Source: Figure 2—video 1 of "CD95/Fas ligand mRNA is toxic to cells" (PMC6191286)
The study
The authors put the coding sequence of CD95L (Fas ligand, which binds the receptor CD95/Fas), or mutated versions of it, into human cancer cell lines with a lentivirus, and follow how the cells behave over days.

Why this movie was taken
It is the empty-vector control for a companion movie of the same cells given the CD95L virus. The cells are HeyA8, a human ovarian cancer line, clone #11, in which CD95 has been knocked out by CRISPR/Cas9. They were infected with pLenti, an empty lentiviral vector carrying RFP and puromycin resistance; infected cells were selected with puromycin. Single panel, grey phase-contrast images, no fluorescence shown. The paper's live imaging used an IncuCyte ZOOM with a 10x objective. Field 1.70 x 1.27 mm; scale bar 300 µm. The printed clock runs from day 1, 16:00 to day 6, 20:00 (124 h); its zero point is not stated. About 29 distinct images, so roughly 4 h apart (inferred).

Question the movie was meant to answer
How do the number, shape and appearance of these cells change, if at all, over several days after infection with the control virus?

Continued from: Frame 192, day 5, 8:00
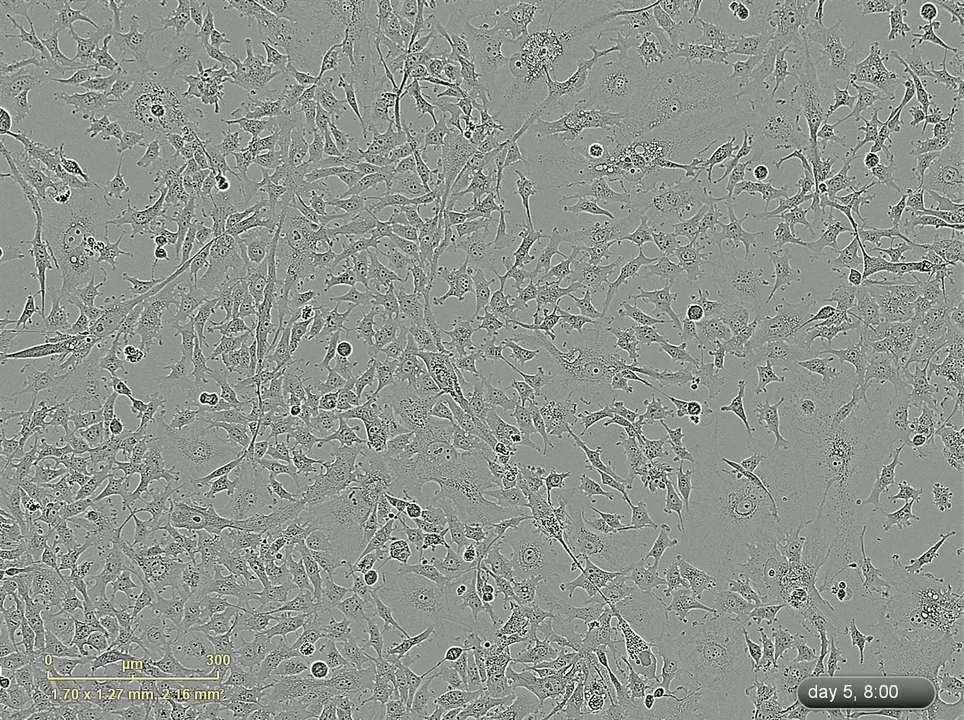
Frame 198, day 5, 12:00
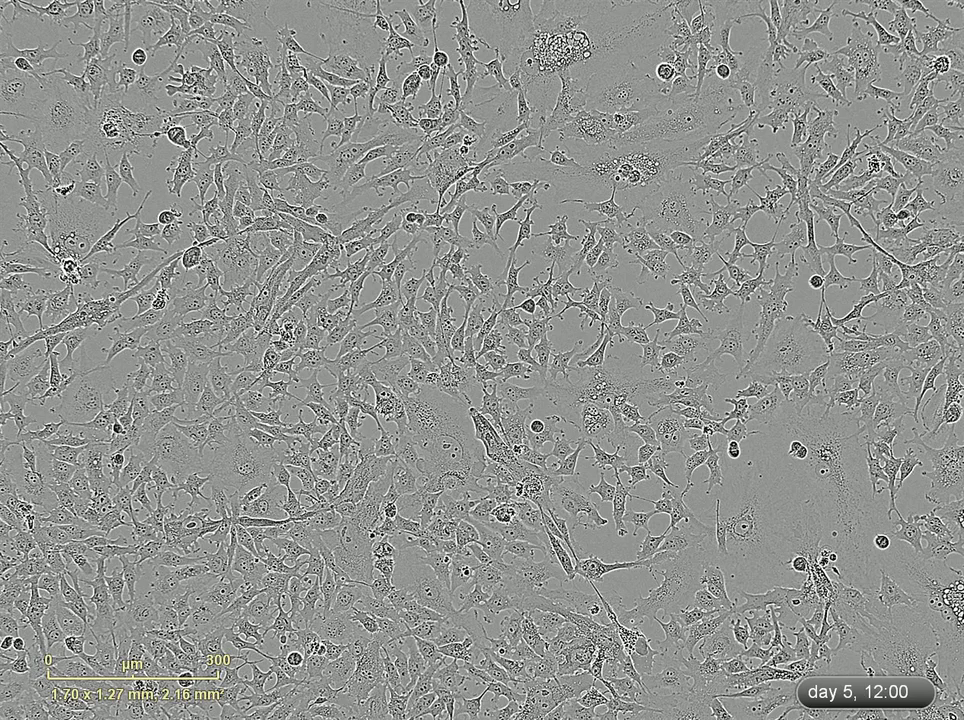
The population keeps cycling toward confluence on the left. Most of the smooth round cells are at new positions, and the bright dumbbell cell is gone with spread cells where it sat, which fits completed division, though migration prevents a firm match.

The granular strand cell turns its earlier contraction into movement. Its short, sharp-edged body lies about 100 µm farther down toward the right, as if releasing its tail let myosin pull the rear along. Below it, a broad flat cell with a large nucleus is no longer recognisable and narrow cells lie nearby; it may have contracted into one of them. A polygonal neighbour has narrowed and put out a long side arm.

Vacuolation fluctuates: coarse vesicles are again prominent in the lower-right cell and pack the one at the top edge, both still attached. Swollen endolysosomes or macropinosomes remain likely. Granular, lobed bodies, some probably dying, stay scattered, and the right-of-centre giant remains spread and undivided.

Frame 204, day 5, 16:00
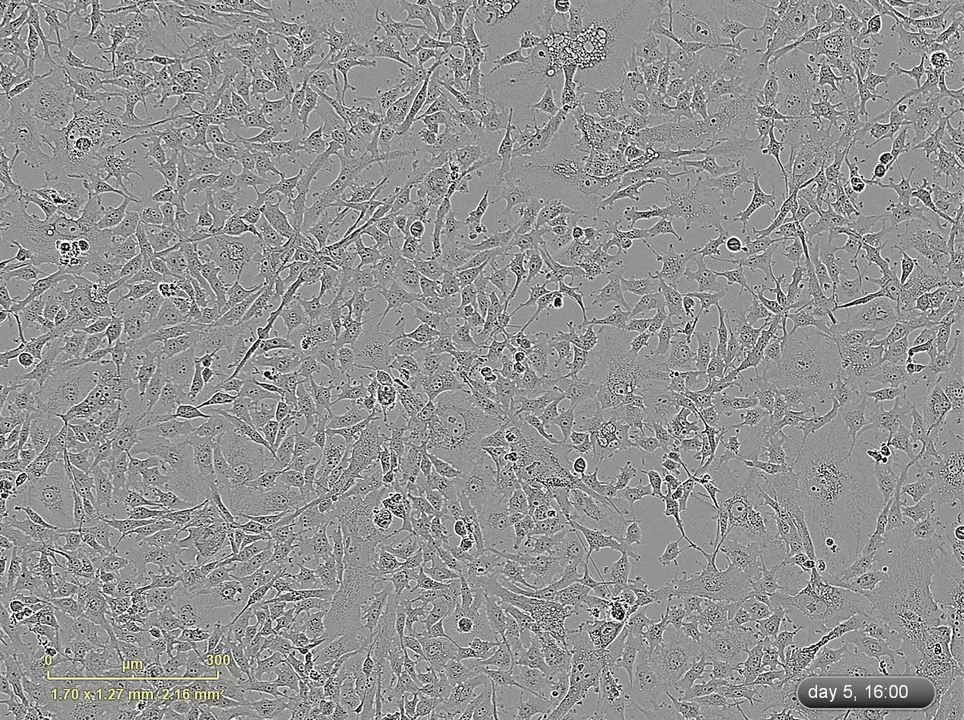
The population keeps dividing, and small cells now crowd the remaining open ground on the right, much of which is probably thin cytoplasm of giants. Most smooth round cells have changed places since the last image. Closely apposed round pairs to the right of the central flat giant and near the upper right are probably daughters in late cytokinesis, though some could be dying. By contrast, two granular, lobed bodies below left of that giant probably persist from 4 h earlier, which favours damage over mitosis.

The granular strand cell is no longer a sharp-edged column. A broad granular lamella lies just to its lower right, so it has probably respread by renewed actin growth and adhesion. The elongated cells below it are also unrecognisable, with only a fine fibre left.

The right-of-centre giant changes shape for the first time in days: it has probably drawn in its broad lamella to a star-shaped granular body with a few arms, its single nucleus still visible. A second flat giant to its right stays spread. Vacuolation remains uneven: the top-edge cell has coarser vacuoles and a narrow downward arm, while the lower-right cell now appears as a thin granular sheet without conspicuous vacuoles.

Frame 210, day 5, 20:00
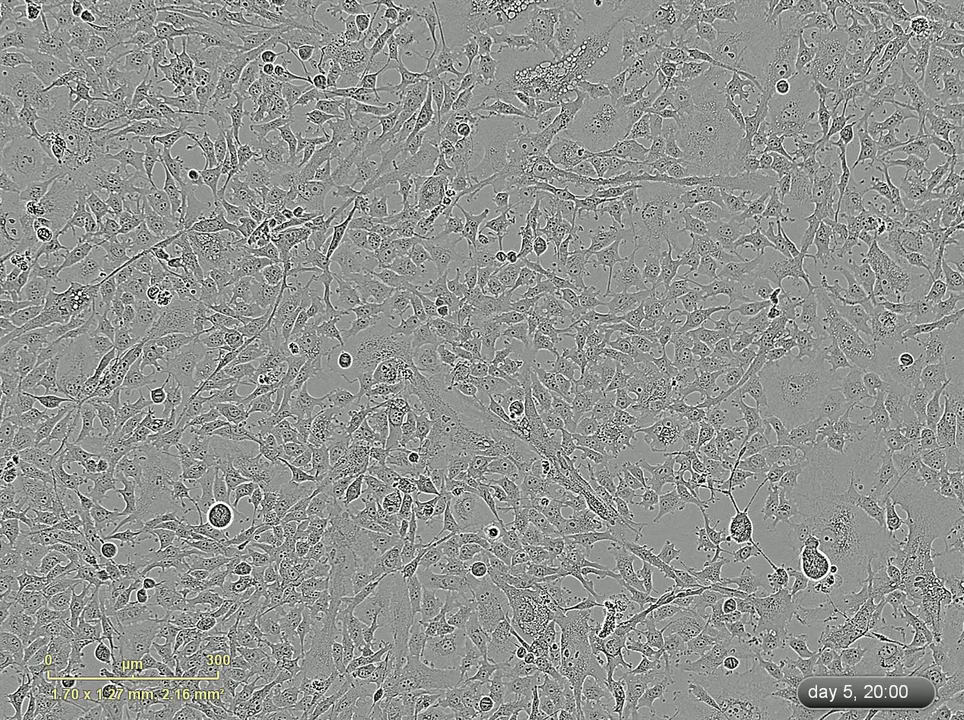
The population is still cycling, and several smooth round cells at the left now give more direct evidence of mitosis: at least two carry a dark bar across the middle, probably chromosomes aligned at metaphase. A much larger sphere, about 45 µm wide, has appeared at the lower left where broad flat cells lay 4 h earlier. It is probably another polyploid cell rounding to divide, though detachment before death is possible.

At the lower right, the right-of-centre giant itself is probably pulling off the plastic. The star-shaped granular body it had become is now compact and phase-bright, still tethered by long, thin retraction fibres. A bright pear-shaped cell beside it, perhaps the granular cell from the former lower-right strand, has rounded too and overlies the edge of a second giant, which stays flat. Both rounded cells could be entering mitosis, contracting reversibly or dying.

In the centre, the granular lamella is replaced by a diagonal band roughly 500 µm long, probably one or two large cells repolarising. The vacuolated top-edge cell loses its downward arm and elongates with its vacuoles intact, so it is still remodelling its shape. Dying-looking bodies stay scattered.

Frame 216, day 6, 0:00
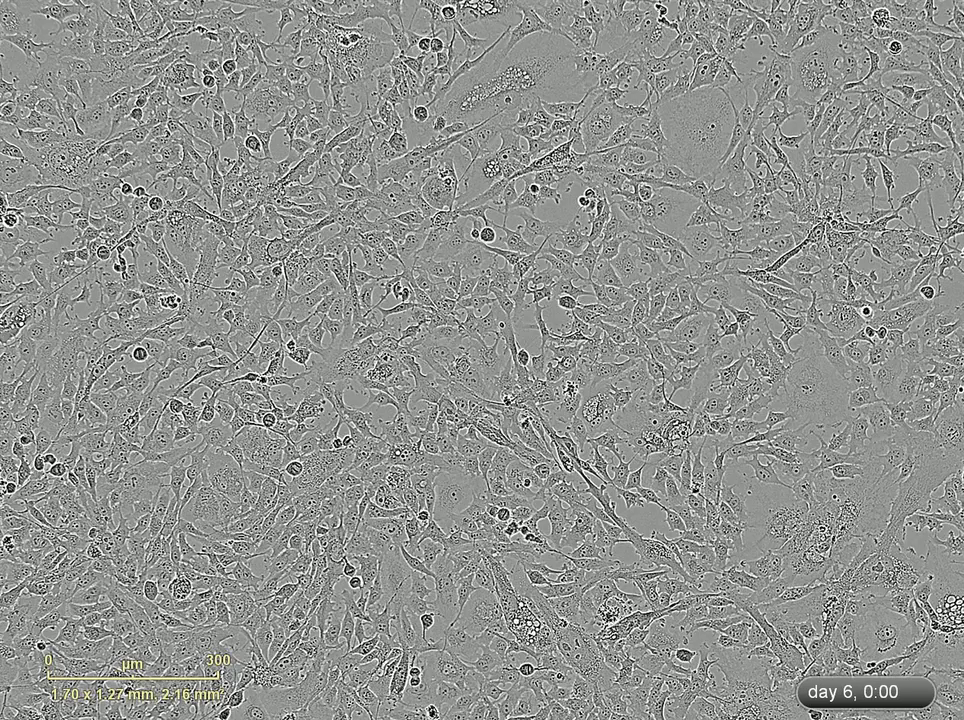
The large sphere at the lower left probably completed a division. Where it stood on nearly bare plastic, two broad cells with separate granular nuclear regions now lie side by side. That fits cytokinesis and respreading of a polyploid cell rather than death, although one binucleate cell or incoming neighbours remain possible. The small cells also keep cycling: earlier metaphase-like cells are gone from their places, and new round cells carry a central bar, probably aligned chromosomes.

At the lower right, the tethered compact cell, probably the right-of-centre giant, and the bright pear-shaped one have lost their rounded forms. Flat granular cells now occupy that area, one with a granular centre in a broad smooth lamella close to the giant's former place. No clear daughter pair is seen, so contraction followed by respreading is likelier than division or death, though the crowding leaves the match unsure. The second giant beside them keeps its two-nucleolus nucleus and flat shape.

The vacuolated upper giant spreads a broad lamella again, with its vacuoles around its nucleus, while coarse vacuoles become prominent in cells at the bottom and right edge. Vacuolation is thus compatible with active spreading. Fragmented bodies remain scattered.

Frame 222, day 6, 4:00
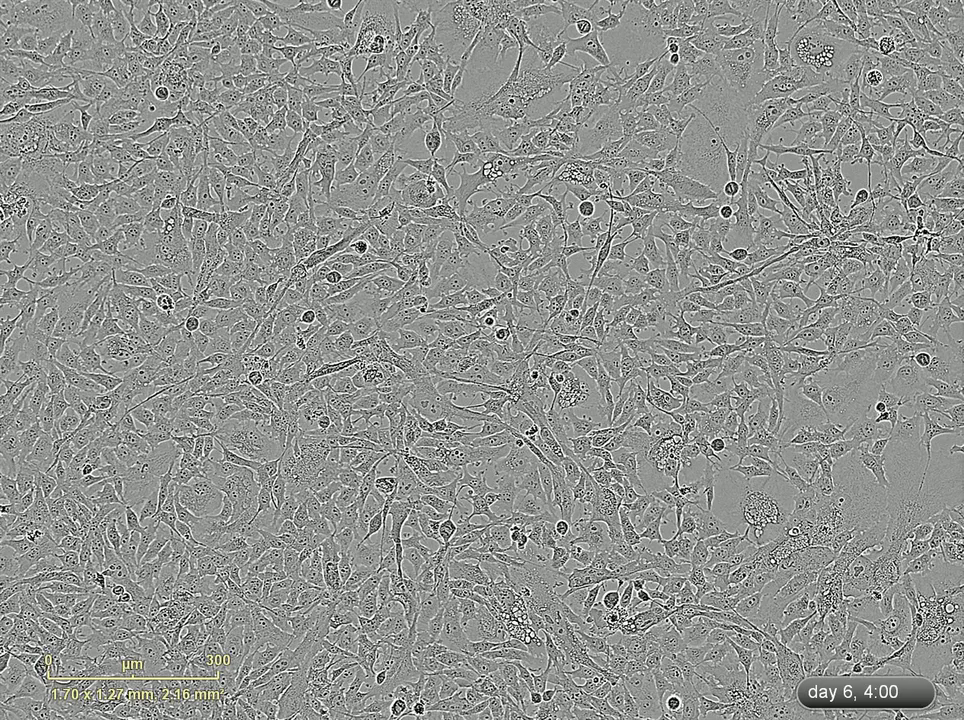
The population is nearing confluence on the left and centre, where small cells now fill the bare notch beside the lower central strand. Division and crawling could both supply them. Most smooth round cells are again at new positions, consistent with continued mitotic turnover. The tight cluster of dark, lobed bodies left of the strand's lower half persists in slightly altered form, so those cells are more likely dying than dividing.

The flat cell with a clear nucleus left of the strand is gone, its ground taken by small spread cells. It may have contracted into one of the compact, long-tailed cells nearby, but the match is unsure.

Coarse vacuoles are now conspicuous in more large cells, including one at the upper right and a compact one at the lower right, while the upper giant draws in its lamella and shows fewer. Swollen endolysosomes or macropinosomes still fit; crowding or nutrient depletion may contribute. Because this occurs with empty vector and without CD95, vacuolation alone cannot be attributed to CD95L.

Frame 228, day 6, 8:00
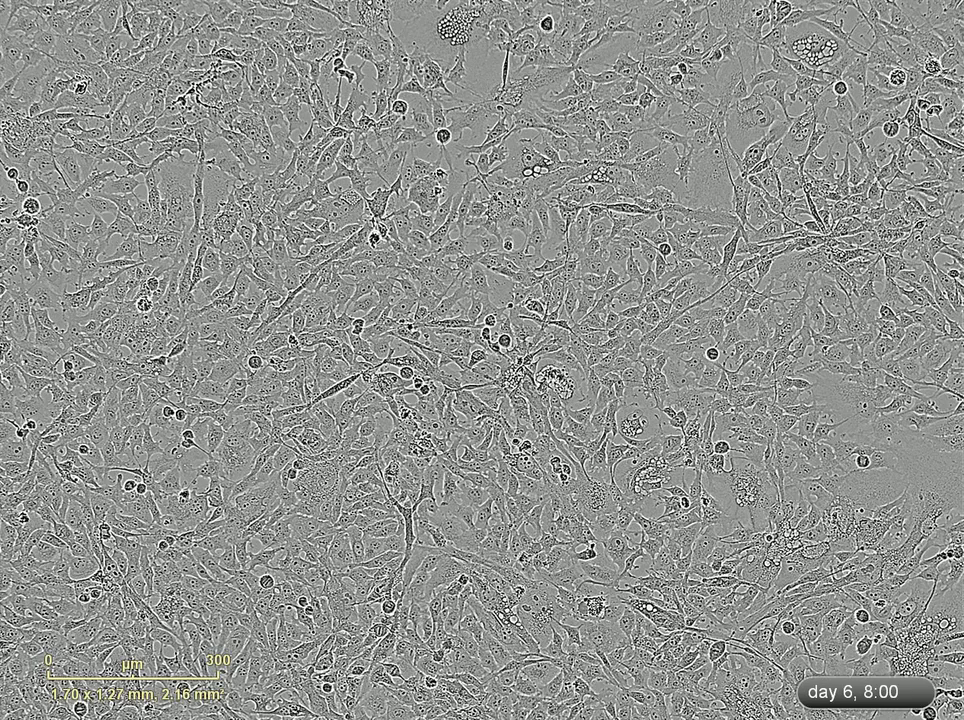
The population is still dividing as it closes its last gaps. Smooth round cells and tight pairs are at least as common as 4 h earlier and mostly at new positions, and a few carry a central bar, probably aligned chromosomes. Near-confluence has therefore not visibly stopped mitosis, though the net gain is too small to count reliably.

Vacuoles in the large cells are being remodelled unevenly. The top-edge and upper-right giants hold coarse vacuoles packed beside broad, still-attached lamellae. A cell near the bottom now has a few large vacuoles instead of many, as if vesicles fused or some emptied. One at the lower right looks more finely granular, while a flat cell right of centre newly shows a compact cluster. Endosomal fusion and shrinkage would explain this, but cell identity is not always certain.

The large round cell at the lower centre is gone; a dark, vesicle-filled body and an elongated vacuolated cell lie nearby, so its fate is unclear. Dark, shrunken branched cells at the upper left may be contracting or dying, but damage remains local.

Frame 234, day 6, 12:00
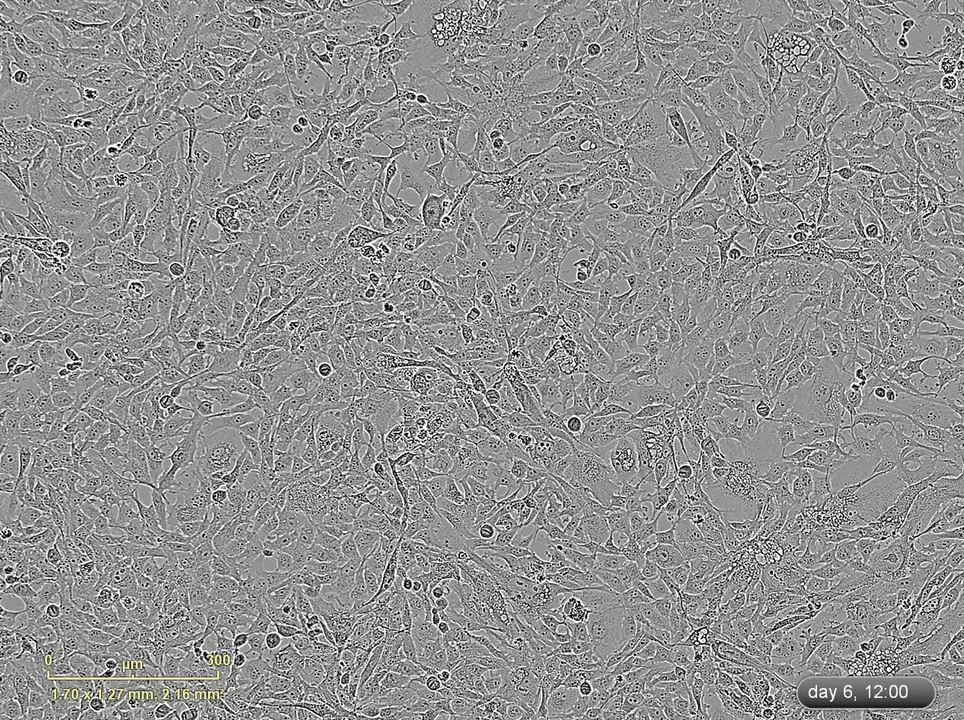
The population is still dividing close to confluence. Several smooth round cells, including one beside the vacuolated cells right of centre, now carry a clear bar across the middle, probably chromosomes aligned at metaphase. A run of small round pairs newly appears right of the lower central strand; these are probably neighbouring late divisions, although some could be dying. Contact with neighbours has therefore not yet stopped entry into mitosis.

The dark, branched cells at the upper left are gone, replaced by spread cells without matching debris, so transient contraction is likelier than death, unless neighbours moved in. In contrast, the vesicle-filled body at lower centre remains compact, which favours damage.

Vacuoles keep remodelling: those in the upper-right giant look larger, perhaps through fusion, while the cell near the bottom has lost its few large ones and holds smaller vesicles. The flat cell right of centre with a compact cluster probably shifted about 50 µm, so vacuolated cells can still move. At the lower right, small and elongated cells crowd the edges of smooth areas that are probably the thin lamellae of giants, whose vesicle clusters sit toward one side.

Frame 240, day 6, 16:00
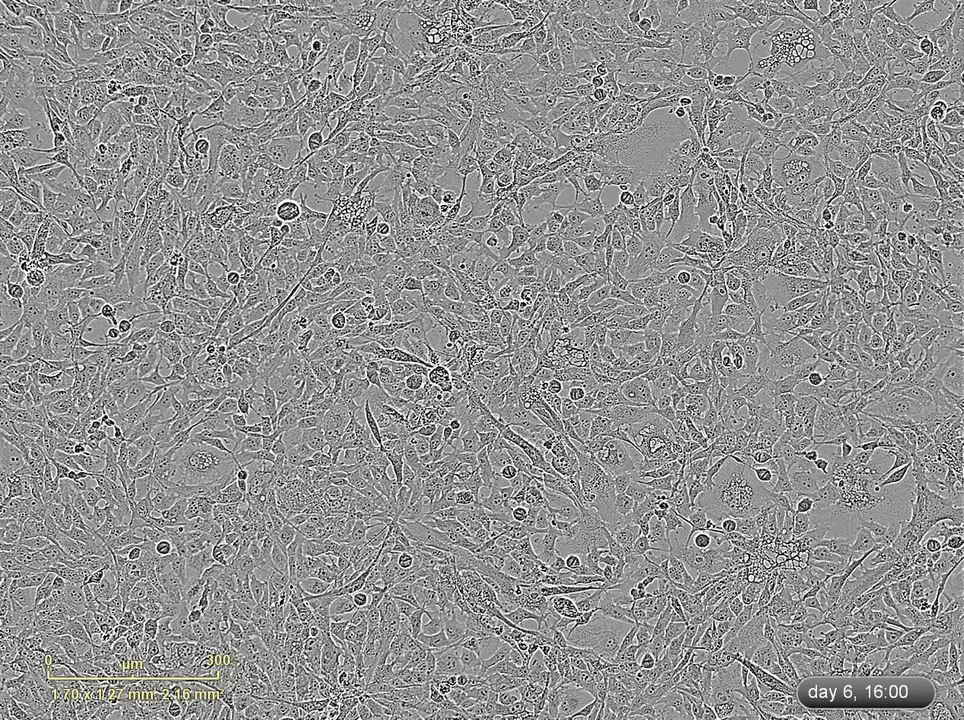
The giant vacuolated cells are still spreading inside a nearly confluent layer. At the lower right, two of them now hold granular vesicle clusters near the middle of broad, smooth lamellae, whereas 4 h earlier the clusters sat toward one side. The right-hand cluster has probably moved about 70 µm. Actin-driven spreading around a repositioned cell centre would explain both. The left one may be the long-watched right-of-centre giant, since it occupies nearly the ground where that cell contracted and probably respread; if so, the giant has survived its rounding. A giant at the upper centre also shows a broader, clearer lamella.

Vacuole remodelling continues: a cell right of centre now has a few large, irregular vacuoles where it had many, as fusion would produce, while the bottom-right group is coarser.

Small cells keep dividing. Barred, metaphase-like cells occupy new positions, and a close pair above the two giants is probably late in division. A bright sphere about 40 µm wide at the upper left may be another large cell entering mitosis, or detaching to die. Compact bodies remain scattered, so death is still local.

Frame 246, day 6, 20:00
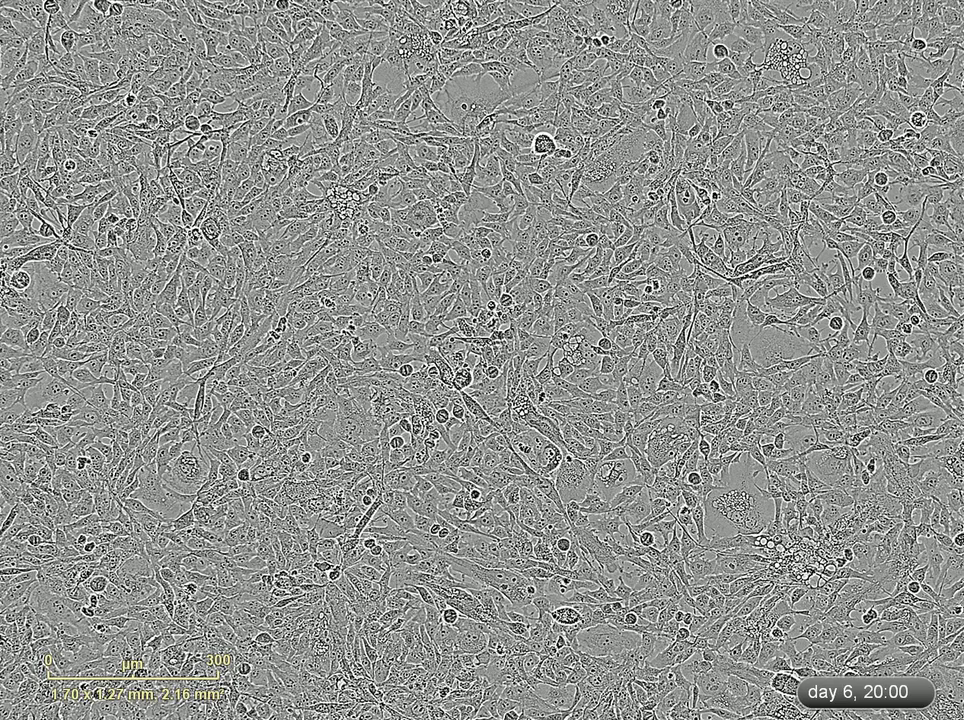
The control population ends the movie still dividing in a nearly confluent layer. Round cells with a central bar, probably metaphase chromosomes, and tight late-division pairs occupy new positions. Compact, vesicle-filled bodies at lower centre persist, so damage continues but stays local.

The giants lose ground unevenly. At the lower right, the left one keeps its lamella around the vacuole cluster, while its neighbour's broad sheet has shrunk or been overgrown, with small cells now there. The upper-centre giant has also lost its clear lamella, probably by contraction. The large sphere at the upper left is gone without a recognisable daughter pair, leaving its fate open; another has appeared at upper centre.

The cell right of centre again holds many smaller vesicles, so fusion was not a lasting outcome, if this is the same cell. The lower-right group has larger vacuoles.

Empty vector and selection thus permit sustained growth from sparse to crowded, with giant, vacuolated cells as a background feature.

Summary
CD95-knockout HeyA8 cells carrying the empty vector attach, crawl and round up briefly to divide. About forty mostly compact cells at day 0, 0:00 had spread and become roughly sixty by day 1, 16:00. About 75 were present at day 2, 8:00, 120 at day 3, 0:00, 185 at day 3, 16:00 and roughly 300 at day 4, 8:00, a doubling about once a day. Division probably drove this, because round cells and bridged pairs repeatedly gave way to spread cells. The left side was crowded by day 5, 8:00, and the layer was nearly confluent by day 6, 20:00, where barred, metaphase-like cells remained.

Giant flat cells, some already broad on day 0, followed a different course. Most extended and contracted, probably through actin growth, myosin contraction and adhesion turnover. At least two large cells probably divided, near day 5, 0:00 and day 6, 0:00. The right-of-centre giant stayed undivided for days, probably contracted to a compact body by day 5, 20:00, and probably respread without an evident daughter pair. Coarse vacuoles were present in some flat cells by day 3 and became more widespread later. Cells that looked dead stayed scattered.

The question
Number rises strongly, from about forty cells on day 0 to a nearly confluent layer too dense to count reliably on day 6; the day 1, 16:00, day 4, 8:00 and day 6, 20:00 frames show this best. Shape stays mixed: small star-shaped or spindle cells come to dominate and pack together, while giants persist and some become vacuolated (day 6, 0:00 and 20:00). Death stays local throughout. The movie answers the question clearly for growth, but only partly for appearance and death, because fates were rarely traceable at 4 h spacing. Without uninfected cells or RFP images, it cannot isolate the vector's own effect. In the companion CD95L movie the field is still sparse at day 6, 20:00, while vacuolated giants appear there too, so the clear contrast lies in growth, not in vacuoles. That field also starts with fewer cells.

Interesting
First, the giants may be a polyploid reservoir that is only partly arrested. One stayed undivided for days while two large cells apparently produced pairs. In the related HEY line, drug-induced polyploid giants yield smaller daughters by budding [PMC3858113]; the events here look more like rounding and splitting in two. Their large size is clear; polyploidy and division are probable. A nuclear marker, DNA-content measurement and imaging every few minutes would test this, with uninfected cells showing whether giants belong to the clone itself.

Second, large cells carry coarse vacuoles that swell and shrink while the cells remain attached and spread. They could be endolysosomes or macropinosomes. Crowding or nutrient depletion may contribute late, but cannot explain those seen while the culture was sparse. In other cells, extreme macropinosome swelling can lead to non-apoptotic death [PMC4329815]; here vacuolated cells were seen to respread. Their presence is certain and their reversibility probable, but their identity is a guess. LAMP1 labelling, dextran uptake and medium renewal would separate these.

Third, mitosis continues close to confluence, suggesting weak contact inhibition, as in many carcinoma lines. I am fairly confident that division continues, but not that its rate is unchanged. Tracking a FUCCI cell-cycle reporter against local density, with YAP staining, would test this.

